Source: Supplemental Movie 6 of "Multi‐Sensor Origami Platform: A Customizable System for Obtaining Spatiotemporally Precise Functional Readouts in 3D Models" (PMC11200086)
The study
The authors build a device with folding PDMS walls that carry electrodes. The walls close around a separately made 3D tissue, so that electrical activity and barrier function can be measured. They test it with 3D neuron cultures, brain endothelial cells and brain organoids.

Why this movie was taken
It is part of checking the 3D neuron cultures grown in the device. Cells from the cortex of 1 to 4 day old rat pups were seeded 1:1 with Matrigel; a drug (FUdR) was added after day 3 to limit glial growth. The cells were loaded with a calcium dye (Oregon Green 488 BAPTA, 10 µM, 40 min at 37 °C; green, brighter when calcium rises) and filmed on an inverted confocal microscope. No stimulus is described. Single panel, one colour. The frame interval, scale and culture age are not given; about half of the file's frames are repeats. The main text also cites this movie number for other content, but the supplement's list and the frames fit calcium imaging.

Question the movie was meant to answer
Does calcium change over time in the cultured cells, and if so, in which cells and when?

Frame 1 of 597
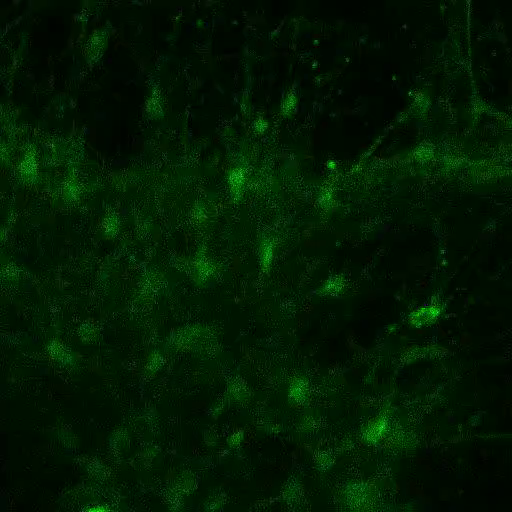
Cortical cells from newborn rats have settled at many depths in a Matrigel scaffold, with sharply defined cell bodies lying among blurred, out-of-plane ones. The culture should contain mostly neurons plus some surviving glia, since FUdR kills dividing cells and spares postmitotic neurons, but this dye loads both and cannot tell them apart. Several cells have put out processes: one soma in the upper right sends a long, slightly beaded neurite toward its neighbours, and a branched process runs beside it, so the physical basis for a network is present.

In neurons generally, resting cytosolic calcium is held near 100 nM by pumps and exchangers. Action potentials open voltage-gated channels, and calcium floods in within milliseconds and clears over roughly a second; glia usually show slower waves fed by internal stores. Oregon Green BAPTA binds that calcium and brightens, so the movie asks which cells fire or signal spontaneously, and whether they do so together.

At this moment most somata glow dimly, consistent with resting calcium, because this dye fluoresces appreciably at rest. A few are brighter, notably a granular cell at the right, but uneven dye uptake, depth or poor health could explain that as well as raised calcium. Small round bright bodies are probably debris or dying cells. Only change over time can show activity.

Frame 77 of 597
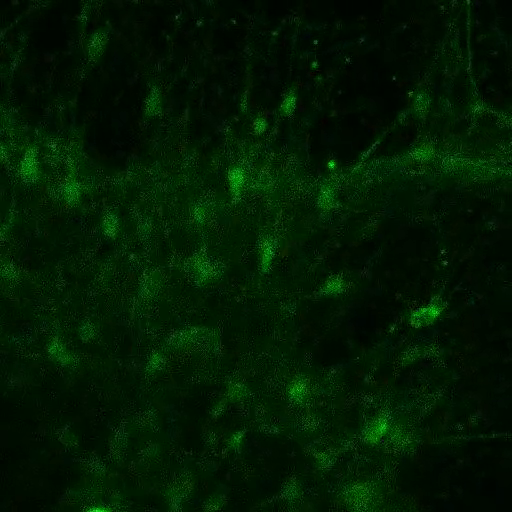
A small group of cells has already signalled together twice while most of the culture stays at baseline. Several dim, blurred somata, two lying close together in the dense part of the culture and two at the edge of the field farthest from the long-neurite cell, brighten by about 15 to 30% near frames 25 and 54. Each rise takes only a few frames and is followed by a slower fall. A soma below the granular cell joins the first event by about 9%. At the second, the surrounding mesh of processes also brightens by about 5%, far more than the empty gel.

A fast rise with a slower decay is what calcium entry followed by clearance by pumps and exchangers looks like, and the shared timing in separated cells suggests they are coupled, probably by synapses. In rat cortical cells grown in Matrigel, spontaneous network bursts occur about 1 to 5 times per 100 s (PMC5220075), but without a frame interval no rate can be given here. Synchronised glia cannot be excluded.

The long-neurite cell and most sharply focused somata stay flat. The granular cell remains among the brightest and drifts only slightly down, so its brightness is not a passing transient; heavy or compartmentalised dye, or chronically raised calcium, fits better.

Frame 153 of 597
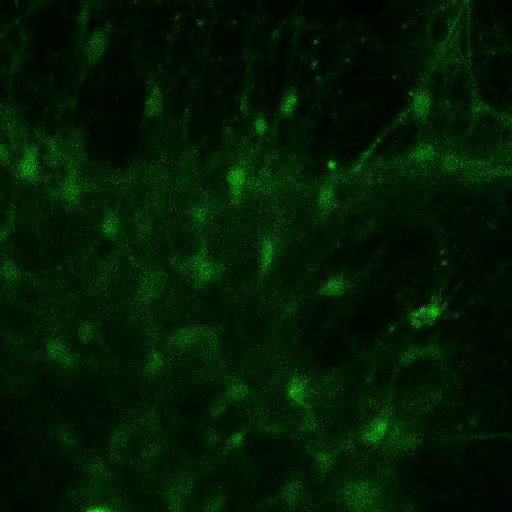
Calcium is probably beginning to rise slowly in the cell with the long neurite, while brief transients continue in other cells. From about frame 100 the process on the far side of its soma brightens first, by about 70% by frame 153, the soma by about 45% and the long neurite by less than 20%. The rise therefore seems to begin in the outer process and move inward.

Elsewhere the events look quicker. Two of the blurred somata that signalled together earlier brighten again near frame 99, the soma below the granular cell does so near 122, and a soma farther into the lower culture jumps by about 17% within a few frames around 146, its process brightening just after. Such abrupt steps fit calcium entering during a burst of firing; no moment in this interval recruits three or more of the synchronised group.

The climb in the long-neurite cell is too gradual for a single action potential. It fits repeated firing, a sustained influx or a slow store-fed rise of the glial kind. The soma keeps the same width as it brightens, which favours calcium, but nearby branched processes also become clearer, so a small focal shift may contribute. A later fall in this cell, with its outline still sharp, would favour calcium.

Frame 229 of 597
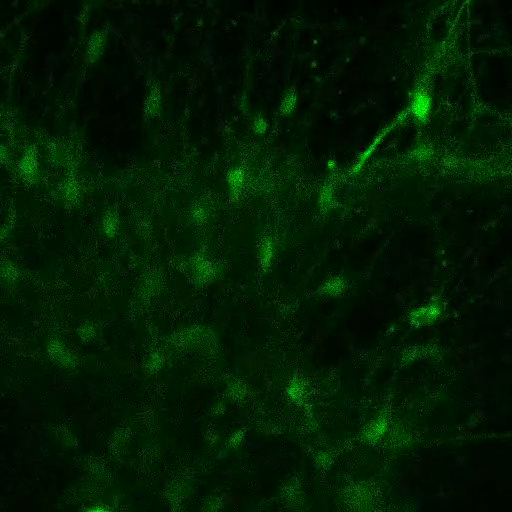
Calcium is now most likely climbing strongly through one cell, and it does so in sequence rather than everywhere at once. The outer process has almost finished its rise by frame 165, the soma reaches half of its own rise near 185, and the long neurite only near 202 to 204, so the change travels from the outer process through the soma into the neurite. The neurite's signal over its surroundings roughly quadruples while its thickness hardly changes, which a change of focus alone would not easily do. A slow intracellular wave, or influx building up in one compartment after another, would fit; a focal plane sweeping along a tilted cell remains possible.

Separately, the synchronised group fires off two more joint transients. Near frame 163 three blurred somata brighten by about 12 to 29%, and near 201 all five members rise by about 6 to 31% within a frame or two. The soma that jumped in the lower culture brightens a second time around 190 to 205, with its process, and stays bright.

These brief events rise and fall while the long-neurite cell keeps climbing, so two kinds of calcium behaviour coexist. The soma near the neurite's far end changes little, with no sign that the slow rise has reached it.

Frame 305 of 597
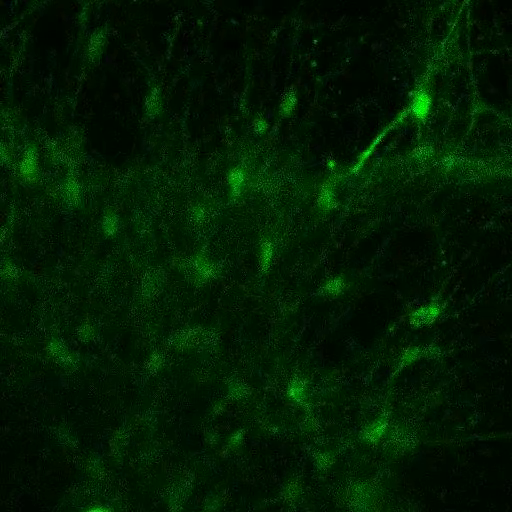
The long-neurite cell has passed its peak: soma and neurite brighten a little further until about frame 260, then begin a slight decline. If this is calcium, removal is starting to outpace entry, but very slowly, unlike recovery from a brief burst.

A second cell now rises, and faster. The arc-shaped soma below the granular cell climbs gently at first and then steeply from about frame 290, by about 30% in 15 frames, and the process linking it to the soma below strengthens along its length. That process was faintly present before, so it has not just grown. The arc cell keeps its width and the granular cell beside it changes little, so calcium entry is a good explanation, though better focus could add to it.

Brief transients continue. Near frame 268 two blurred somata in the dense culture and the soma linked to the arc cell brighten together by about 12 to 21%; one blurred soma also rises near 244, when a small faint cell body nearby jumps by about 30% and then fades. A soma in the fibre band beside the long-neurite cell starts a slow rise after about frame 260. Fine fibres sharpen too, so focus is probably shifting slightly, but shared, abrupt rises in selected cells are better explained by calcium.

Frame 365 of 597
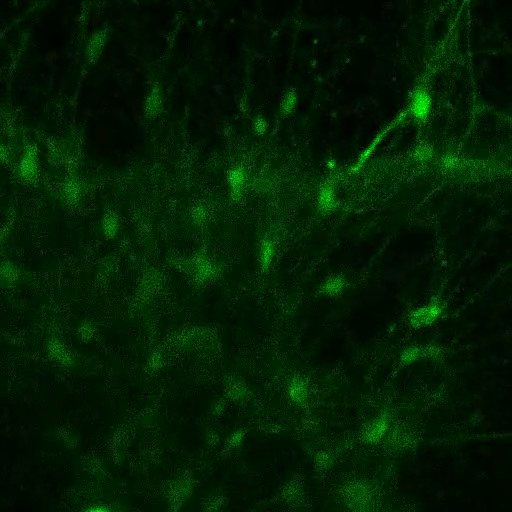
The synchronised group fires one of its strongest joint transients at the end of this interval. From frame 364 four blurred somata brighten together by about 23 to 38%, and the mesh of processes in the dense culture gains about 6%, against about 2% in nearly empty gel. A network burst would produce this, with many cells and neurites admitting calcium at once; a synchronised glial event cannot be excluded. Smaller transients in single cells come before it, between about frames 309 and 325.

The arc-shaped soma crests near frame 315 and then declines slowly, and the process joining it to the soma below fades with it. A steep rise followed by a slower fall supports calcium entry and clearance in that cell. The long-neurite cell also declines by a few percent, while its neurite keeps its thickness, so it has not simply gone out of focus.

Two other cells are now rising slowly. The soma near the neurite's far end gains about 28% and the soma in the fibre band about 18%. Fine fibres above the granular cell also emerge along their whole length, with no advancing tip. They were probably already there, so a small change of focal plane may account for part of these slow rises.

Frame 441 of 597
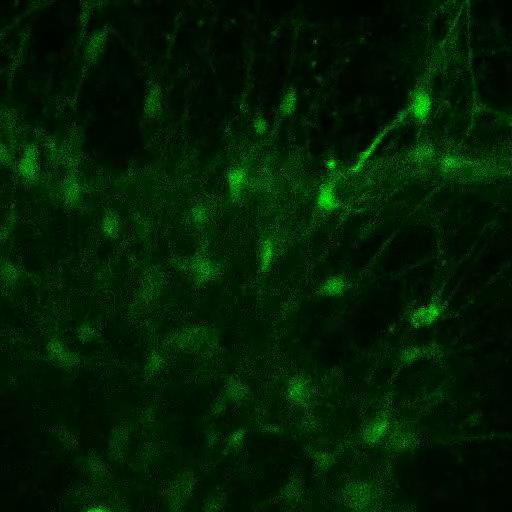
The soma near the neurite's far end brightens strongly, by about 40% over this interval, passing half of its whole rise near frame 380. It keeps its width as its triangular outline and a fine process at its base stand out, so a slow calcium rise is at least as likely as better focus. Two other somata in the same region also brighten gradually, and one of these narrows slightly as it does so, which suggests that focus contributes there.

The synchronised group signals twice more. Near frame 391 two of its somata jump by about 26 to 39% and a third by 20%, with the surrounding mesh gaining about 6%, the largest shared event so far; near 424 four rise by about 11 to 25%. Each time the cells peak within a few frames and then fall, as expected when pumps and exchangers clear a brief calcium load.

The long-neurite cell keeps declining, its soma losing about 9% and its neurite a little less, while the arc-shaped soma also fades. The triangular soma rose some 200 frames after the long-neurite cell, far too slow for one synaptic message. A slow chemical spread, as astrocytes achieve with ATP or gap junctions in other cultures (PMC5640625), or independent changes in each cell are possible; the movie does not decide.

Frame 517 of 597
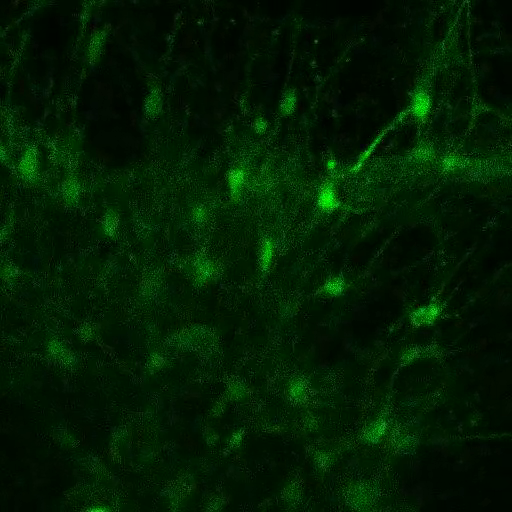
The synchronised group is quieter than before: between about frames 466 and 474 three of its blurred somata brighten weakly, by about 12 to 21%, and not in one sharp step. Near frame 478 the small faint cell body that jumped around 244 does so again, by about 19%, and then fades over some tens of frames. Its rise is brief and local, so it probably fired or released calcium on its own rather than as part of the shared event.

The triangular soma near the neurite's far end gains about another 10% and levels off. The long-neurite cell continues its slow decline in both soma and neurite, so the two neighbours are moving in opposite directions. That is hard to explain by one uniform loss of dye or light; in the long-neurite cell calcium may be slowly clearing while the triangular soma balances entry and removal at a raised level.

Two other somata in the same region keep brightening gradually, and some become slightly narrower, so a gentle change of focus probably adds to these slow trends. It would not produce the quick rises and falls of the smaller events, which occur in cells whose neighbours stay unchanged.

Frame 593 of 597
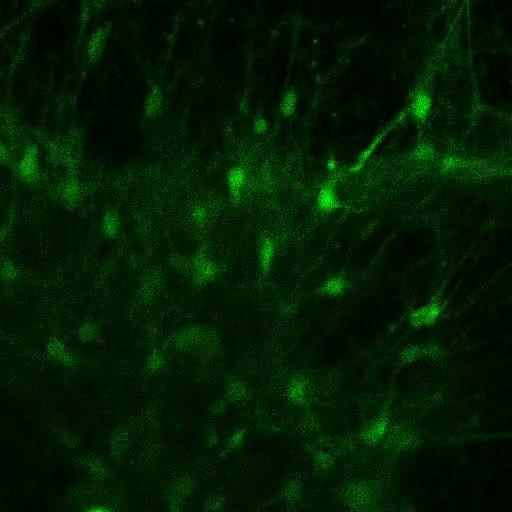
The culture ends this stretch still signalling. Near frame 544 the synchronised group brightens together again, four of its somata by about 6 to 24% and the fifth close behind, and then falls back. A few frames later the small faint cell body rises for a third time and fades slowly, over tens of frames. Rapid entry and slower clearance of calcium fit both.

The slow cells are now mostly declining. The triangular soma loses a few percent from its peak near frame 520. The long-neurite cell has lost roughly a quarter to a third of its earlier rise, and the arc-shaped soma about half. Most other somata do not fade, so general bleaching is not a sufficient cause; slow calcium clearance is likely, with focus or dye loss possible contributors. The neurite still ends short of the triangular soma, so contact between them is not shown.

Taken over the whole movie, two behaviours appear. At least nine times, three or more of five dim somata brightened together for a short time, which suggests spontaneous network activity in part of the culture. Other cells rose slowly, one after another, and declined far more slowly. Voltage was not measured, so firing is inferred, and the slow rises remain less certain than the shared transients.

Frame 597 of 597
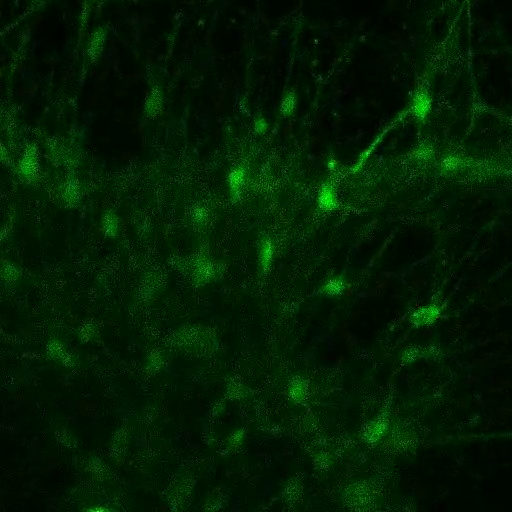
The cells show no new transient over these last four frames, and none of the synchronised somata begins another shared rise. The interval is shorter than most gaps between their earlier joint events, which ranged from about 27 to 120 frames, so this pause does not mean that the activity has stopped.

The long-neurite cell and the triangular soma remain well above their starting levels and vary little more than neighbouring frames do, while the arc-shaped soma ends at the low point of its slow decline. The neurite's tip stays short of the process above the triangular soma, so contact between the two cells is unproven.

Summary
Rat cortical cells, probably neurons with some glia, lie at several depths in Matrigel, linked by a mesh of neurites. Firing admits calcium through voltage-gated channels, glia often release it from stores, and pumps and exchangers then remove it; the dye reports either source.

Two patterns appear. First, five dim, mostly blurred somata brighten repeatedly by roughly 5 to 40% within a few frames and then fall back. Three or more rise together near frames 25, 54, 163, 201, 268, 364, 391, 424 and 544, and in the strongest events the surrounding mesh brightens too. Two other cells give abrupt rises of their own.

Second, a few cells change slowly. The long-neurite cell rises from about frame 100, outer process first, then soma, then neurite, peaks near 260 and loses roughly a quarter to a third of its rise by the end. The arc-shaped soma rises steeply near 290 to 315 and loses half. The triangular soma passes half of its rise near 380, peaks near 520 and barely declines. Fine fibres also sharpen, so slight focal drift adds to some slow trends.

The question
Yes, dye signal changes over time in a way that fits calcium. The best evidence is the joint transients of the dim somata (compare frames 48 and 56, 360 and 366, 387 and 393). They are fast up and slower down, irregularly spaced and confined to the same cells, while most other somata stay flat. Nine such coincidences are far more than the two or three expected by chance. In similar Matrigel cultures of rat cortex, spontaneous bursts occur about 1 to 5 times per 100 s (PMC5220075).

For the slow cells, calcium is likely but less certain: the long neurite keeps its thickness as its signal multiplies, yet one dye offers no calcium-independent reference. Voltage was not recorded and the frame interval is unknown, so firing, real rates and cell type are inferred. Only a subset of visible cells joins, so this is not shown to be culture-wide.

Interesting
First, the synchronised somata are scattered, while brighter cells between them stay flat. They may be neurons sharing synapses, with the flat cells being glia, silent or overloaded with dye. I am confident of the synchrony, not of its cause. Tetrodotoxin and glutamate receptor blockers, with sulforhodamine 101 or GFAP staining to mark astrocytes, would test this.

Second, the slow rise passes through the long-neurite cell from outer process to soma to neurite over about 70 frames, and the triangular soma follows later. A slow intracellular wave, calcium overload under illumination or a plane sweeping a tilted cell could do this. I am confident of the order, unsure of the cause and of any link between the two cells. Timed z-stacks with a calcium-insensitive dye, and repeats at lower laser power, would separate these.

Third, the granular cell begins with a bright rim and a darker, mottled interior, which partly fills in by the end. Dye trapped in organelles, nuclear exclusion or stress could explain the pattern, and focus its change. I am fairly sure of the pattern, unsure of the reason. Organelle and nuclear stains, a viability dye and an ionophore response would help.

